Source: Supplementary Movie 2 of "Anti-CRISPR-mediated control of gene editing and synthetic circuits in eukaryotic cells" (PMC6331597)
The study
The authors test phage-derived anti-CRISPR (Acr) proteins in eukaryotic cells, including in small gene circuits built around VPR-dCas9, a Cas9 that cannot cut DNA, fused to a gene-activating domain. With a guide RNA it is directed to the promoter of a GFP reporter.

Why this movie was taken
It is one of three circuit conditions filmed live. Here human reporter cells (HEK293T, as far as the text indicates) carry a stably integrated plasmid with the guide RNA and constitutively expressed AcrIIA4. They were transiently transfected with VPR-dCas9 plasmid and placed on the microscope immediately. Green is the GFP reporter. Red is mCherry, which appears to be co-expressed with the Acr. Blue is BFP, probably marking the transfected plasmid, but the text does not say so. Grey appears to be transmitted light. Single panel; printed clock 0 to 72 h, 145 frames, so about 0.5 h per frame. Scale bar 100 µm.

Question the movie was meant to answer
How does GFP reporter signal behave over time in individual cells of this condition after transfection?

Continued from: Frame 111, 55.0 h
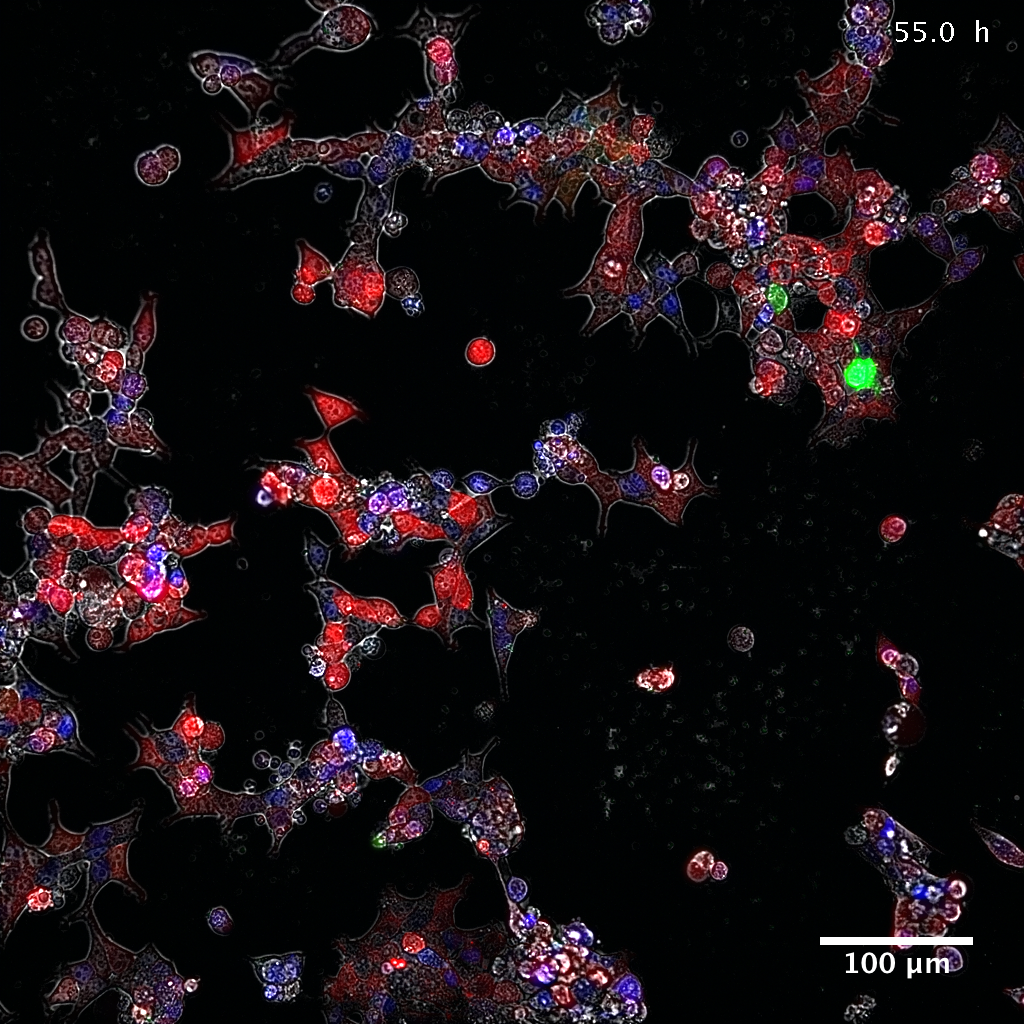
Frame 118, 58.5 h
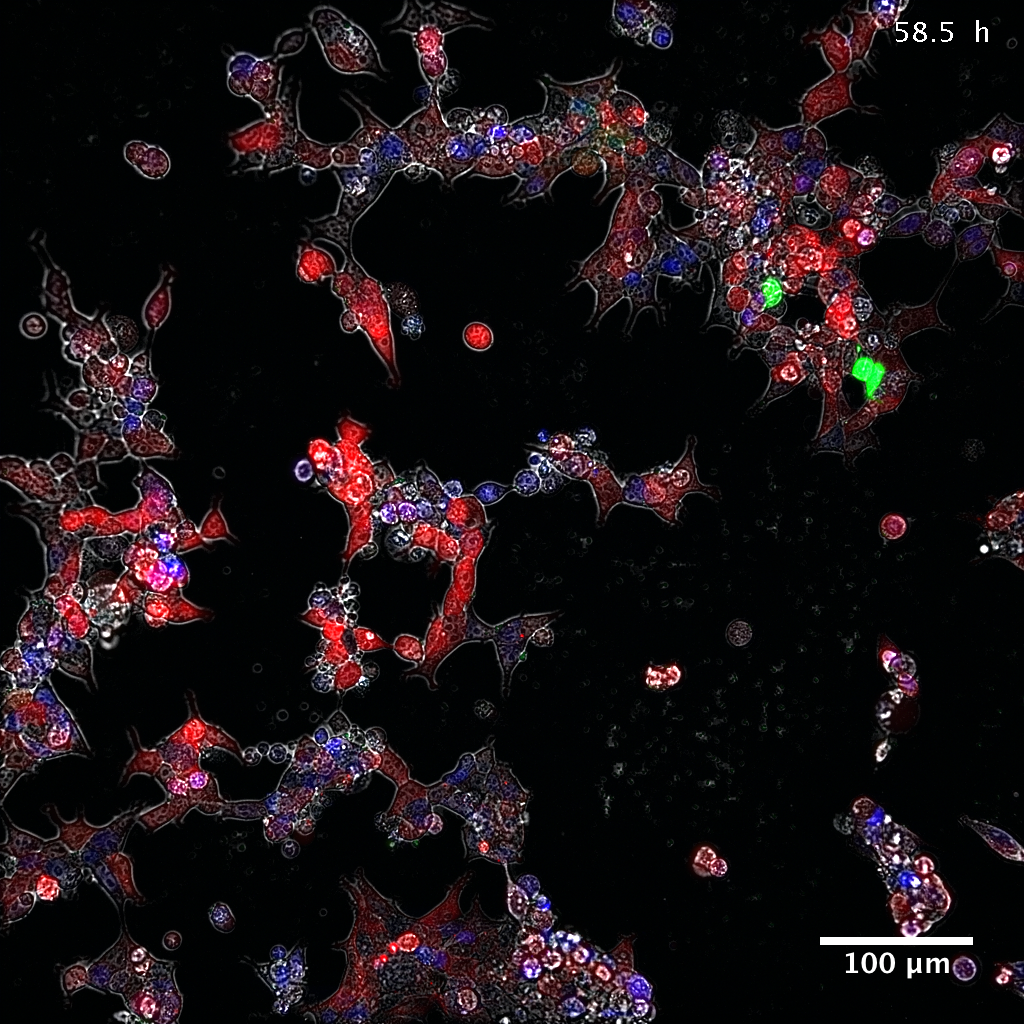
AcrIIA4 is now clearly overcome in a second cell of the right-hand cluster: its GFP climbs nearly steadily and about doubles between 55 and 58.5 h, so this is real induction rather than flicker. The start comes roughly a day after the first escape, which favours a private activator-inhibitor balance in each cell. The original escapee stays intense but goes from a spiky dome to two joined lobes by 58 h, either a late division or reshaping; no boundary is resolved. The faint BFP-positive cell in the older group stays at the same low level, far short of the escapees. The lower central GFP spot has nearly faded, so its slight growth near 54 h was not building escape. Most BFP-positive cells remain GFP-dark.

Above the left end of the middle island, a strongly mCherry-positive triangular cell rounds by 57 h, reattaches by 57.5 h and spreads, without resolved daughters, suggesting temporary detachment. The spindle cell linking that island to the mCherry-rich column retracts by 58 h, leaving a thread. The free mCherry-rich sphere remains single and rounded after its brief pinch, as after a failed cleavage, though simple loss of adhesion remains possible; its retained mCherry suggests an intact membrane.

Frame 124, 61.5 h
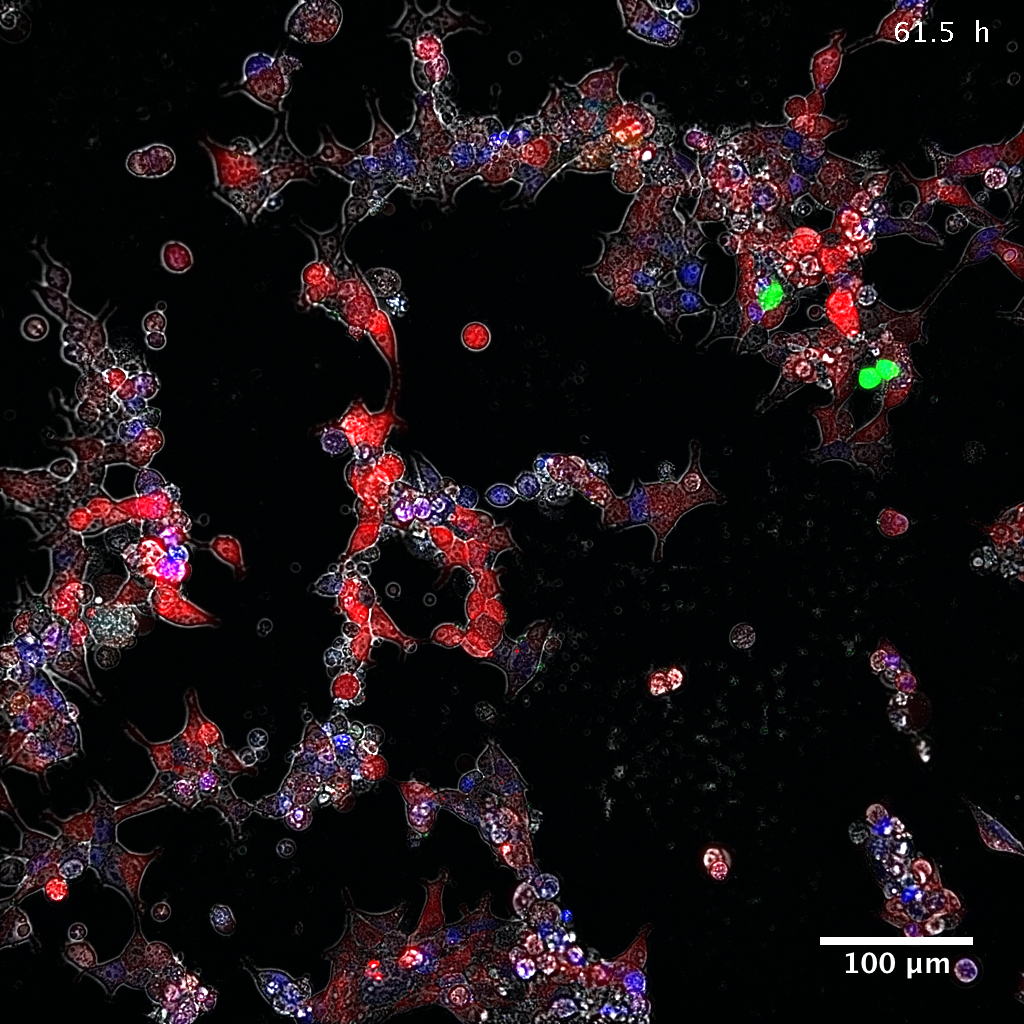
AcrIIA4 still limits strong activation to the two right-hand sites, with no convincing new escape. The original escapee's GFP resolves from an irregular mass into two rounded, touching bodies by 60.5 to 61.5 h, both intense. That strengthens late division, since daughters would share stored GFP, but lobing under stress or two adjoining cells remains possible because the event took hours and no earlier clean mitotic sphere was seen. The second escapee stays bright and compact; its GFP rises by about another quarter to 60.5 h and then levels off. Most BFP-positive cells remain GFP-dark.

Adhesions are being exchanged. The upper-central mCherry-rich cell extends its tail to the mCherry-rich column and makes apparent contact by 61.5 h, as the column also reconnects to the small island below. A cell at the left-central cluster's edge stretches away and is free by 61.5 h; a spindle cell above it detaches and rounds around 61 h. Within that cluster, the long-dead swollen cell is now a granular ball without clear mCherry. Its faint signal in both the GFP and BFP channels is probably the autofluorescence of dead material, not reporter induction.

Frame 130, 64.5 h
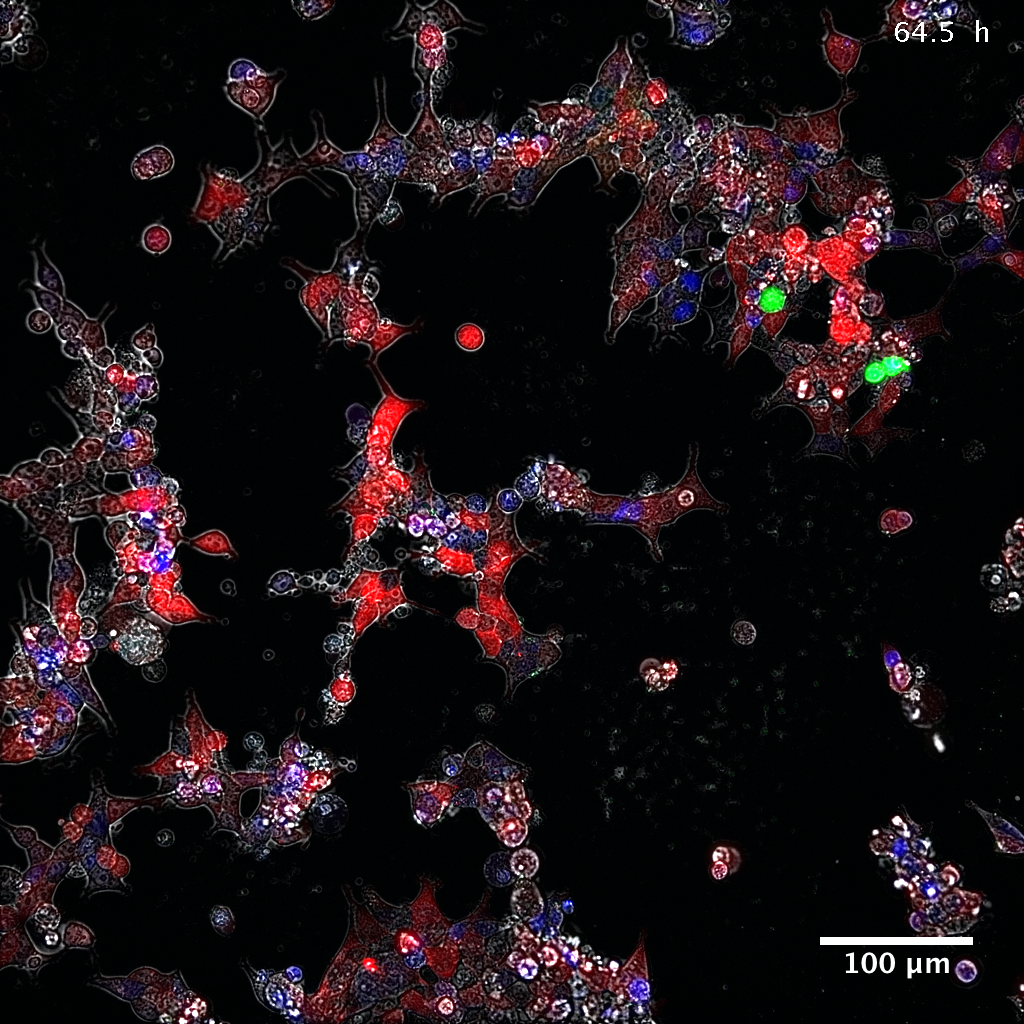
AcrIIA4 still confines strong reporter output to the two right-hand sites, and neither gives evidence of a new round of activation. The second escapee draws in from an irregular body to a sphere by 63.5 h and has small bumps by 64.5 h; its GFP looks brighter, but rounding could simply concentrate existing protein. The original escapee remains two touching, GFP-bright bodies, now smaller and lumpier instead of flattening as healthy daughters would. That weakens my late-division reading and favours stress. BFP-positive neighbours stay GFP-dark.

Contractile pull is breaking up the middle island. Its lower bridge is drawn out to a thin thread that still spans the gap at 64.5 h, while the linking mCherry-rich cell recoils and rounds against its neighbours. Below it, the chain to the next cluster separates by 64 h; that cluster packs against its left neighbour while refractile, blebbed cells accumulate, suggesting death weakens adhesion. The column's top cell stretches toward the upper-central cell, supporting real contact. The free mCherry-rich sphere remains undivided.

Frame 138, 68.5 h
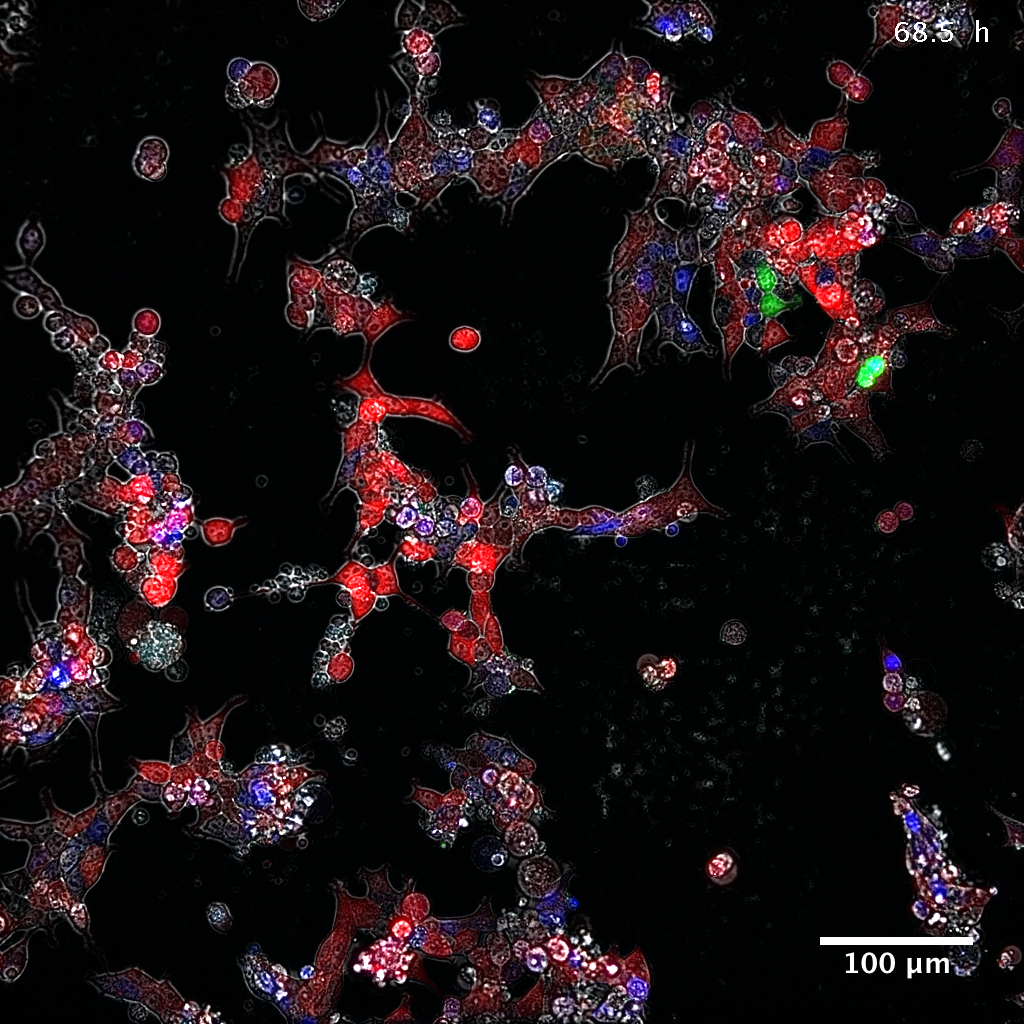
AcrIIA4 still limits obvious reporter output to the two right-hand sites, but GFP-positive cells can apparently be made by division as well as by new escape. The second escapee's bright sphere becomes lobed at 65 h, elongates, and by 68.5 h forms two attached, angular bodies, probably daughters. Each looks dimmer, yet their summed GFP is about unchanged while the area doubles, as expected when stored protein is shared and spread over flatter cells; it need not mean AcrIIA4 has regained control. The original escapee instead keeps shrinking, with strong GFP and BFP overlap, more consistent with stress than with healthy daughters spreading. Most BFP-positive cells remain GFP-dark.

mCherry-rich cells diverge in fate. Above the right-hand cluster, a spherical cell held on tethers splits into two between 67.5 and 68 h, a clear mitosis. At the left-central cluster's lower edge, a spread cell retracts into a sphere by 66 h without dividing. In the bottom island, a cluster blebs from about 65.5 h, suggesting apoptosis. From the column's top, an elongated spindle cell moves out sideways by 68 h, so motility persists.

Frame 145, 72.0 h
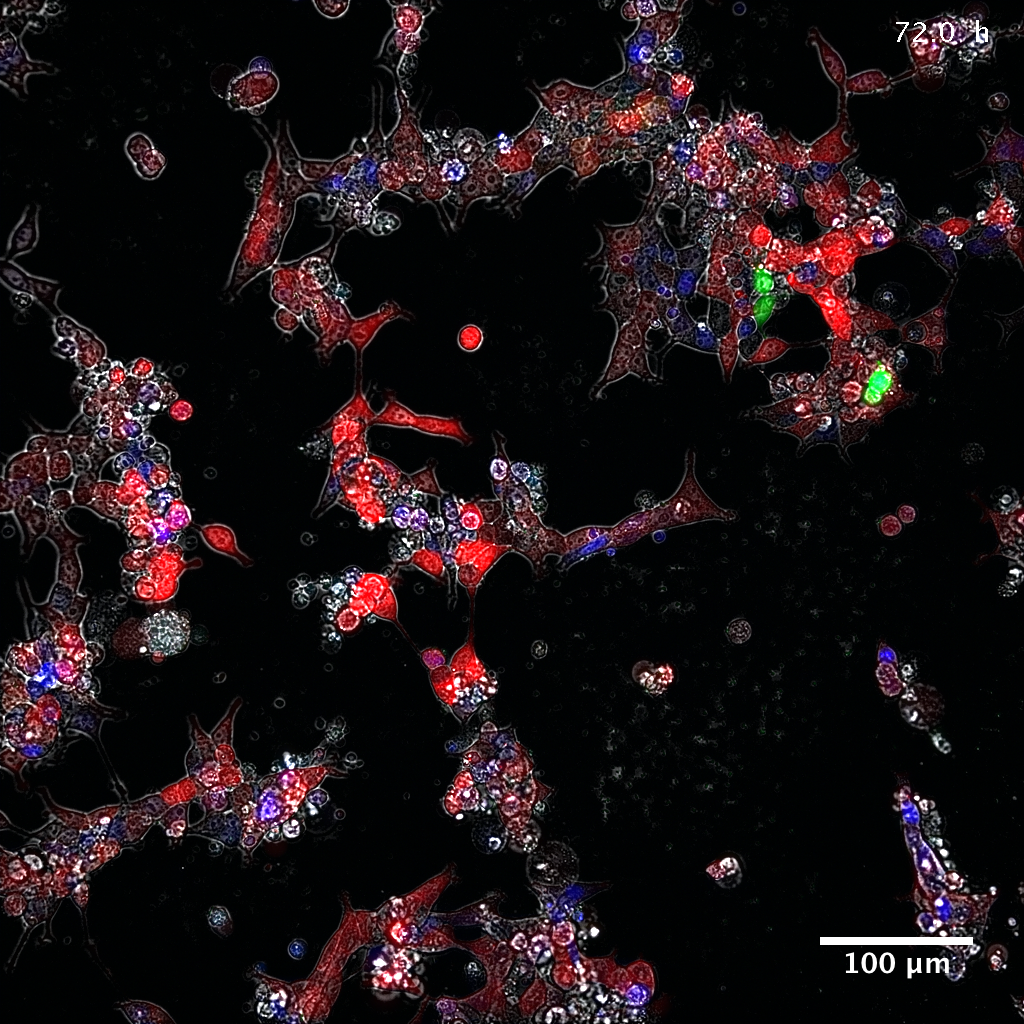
AcrIIA4 keeps the reporter silent in most cells through 72 h, with strong GFP still limited to the two right-hand sites and no new escape. In the paper's inhibitor-free companion condition most of the culture is GFP-bright by now, so the block is strong. AcrIIA4 binds guide-loaded Cas9 one-to-one with sub-nanomolar affinity in vitro (PMC5832863), which fits a pattern in which a cell fires only when VPR-dCas9 exceeds its own inhibitor, though cassette loss remains possible. BFP has fallen by about a quarter from its peak near 48 h, so transient activator is probably being diluted or lost and new escapes are becoming less likely. The second escapee's presumed daughters stay GFP-positive at an unchanged total. The original remains two compact, shrinking lobes with less obvious BFP overlap and GFP-positive specks around it, suggesting blebbing; its GFP may be mostly stored protein.

Contraction reshapes the mCherry-rich cells. The column below the middle island thins from about 70 h to a thread as its lower body balls up among refractile blebs. The small neighbouring island reels in its dying side chain by 72 h. Above the right-hand cluster, the newly divided pair spreads into linked spindle cells; the free sphere never divides.

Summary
AcrIIA4 is thought to cover the PAM-binding surface of guide-loaded Cas9, so VPR-dCas9 cannot dock on the reporter promoter and GFP stays off. Each cell therefore weighs newly made activator against standing inhibitor, which binds guide-loaded Cas9 one-to-one and very tightly in vitro (PMC5832863). At 0 h most cells carry mCherry, at uneven levels, and almost none carry GFP. Nuclear BFP, probably marking the plasmid, appears at about 5 h, is widespread by 18 to 24 h, peaks near 48 h and falls by about a quarter by 72 h, yet BFP-positive cells stay largely GFP-dark. A weak GFP group beside the central island fluctuates from about 10 h and loses its distinct signal by about 46 h; a small spot in the lower central island fades by 58.5 h. One cell in the right-hand cluster starts at about 29.5 h and is intense by 36 h. A second starts at about 52 h, is bright by 58.5 h and probably divides from 65 h. Meanwhile cells spread, divide, join and break bridges, and increasingly bleb and die, so silence persists in a living but stressed culture.

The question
In most cells, GFP stays near background for 72 h although BFP shows that delivered genes are probably expressed (28.5 and 43.0 h). A few cells glow weakly without sustained growth. Two cells switch on strongly, about a day apart, and stay GFP-positive (43.0, 55.0, 58.5 and 72.0 h); the second probably passes its GFP to two daughters. The inhibitor-free companion (Supplementary Movie 1) has GFP from 7 to 8 h and nearly fifty strong GFP patches by 24 h, when this movie has none that strong, so silence here is inhibition and not slow activation. The answer is clear: mostly silent, with rare, late, cell-specific escape. Why those cells escape is only partly shown. VPR-dCas9 and AcrIIA4 are not measured, mCherry is also seen in the inhibitor-free condition and so is only an indirect marker, and saturated display of stable GFP hides whether promoters later switch off.

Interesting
First, both strong escapees arise in one cluster and both carry little visible mCherry; the first has clear early BFP, the second does not. They could share a lineage with a weak or silenced AcrIIA4 cassette, but some BFP-rich, mCherry-poor cells stay dark, so low mCherry is not enough. I have low confidence in shared ancestry. Backtracking cells, then staining AcrIIA4 and dCas9 in sorted GFP-positive cells, would separate these.

Second, weak GFP comes in two forms. The early group beside the central island begins without conspicuous BFP and lasts about a day and a half, suggesting promoter leak. A BFP-positive cell in the same place carries faint GFP from about 46 h that levels off, more like slight escape. I am fairly sure both are real, unsure why. Untransfected and guide-free reporter cells, plus GFP mRNA imaging, would test this.

Third, one swollen cell stays round from 12 h, blebs at about 39 h, loses mCherry from about 44 h and ends as a granular ball with faint, probably autofluorescent signal. Prolonged arrest followed by apoptosis and secondary necrosis is plausible, with moderate confidence. Another mCherry-rich cell, free from 51 h, pinches at 53.5 h and rounds up again, perhaps a failed cleavage. A DNA dye, annexin V and a membrane-impermeant dye would time these steps, and unilluminated or mock-transfected wells would separate imaging from transfection stress.

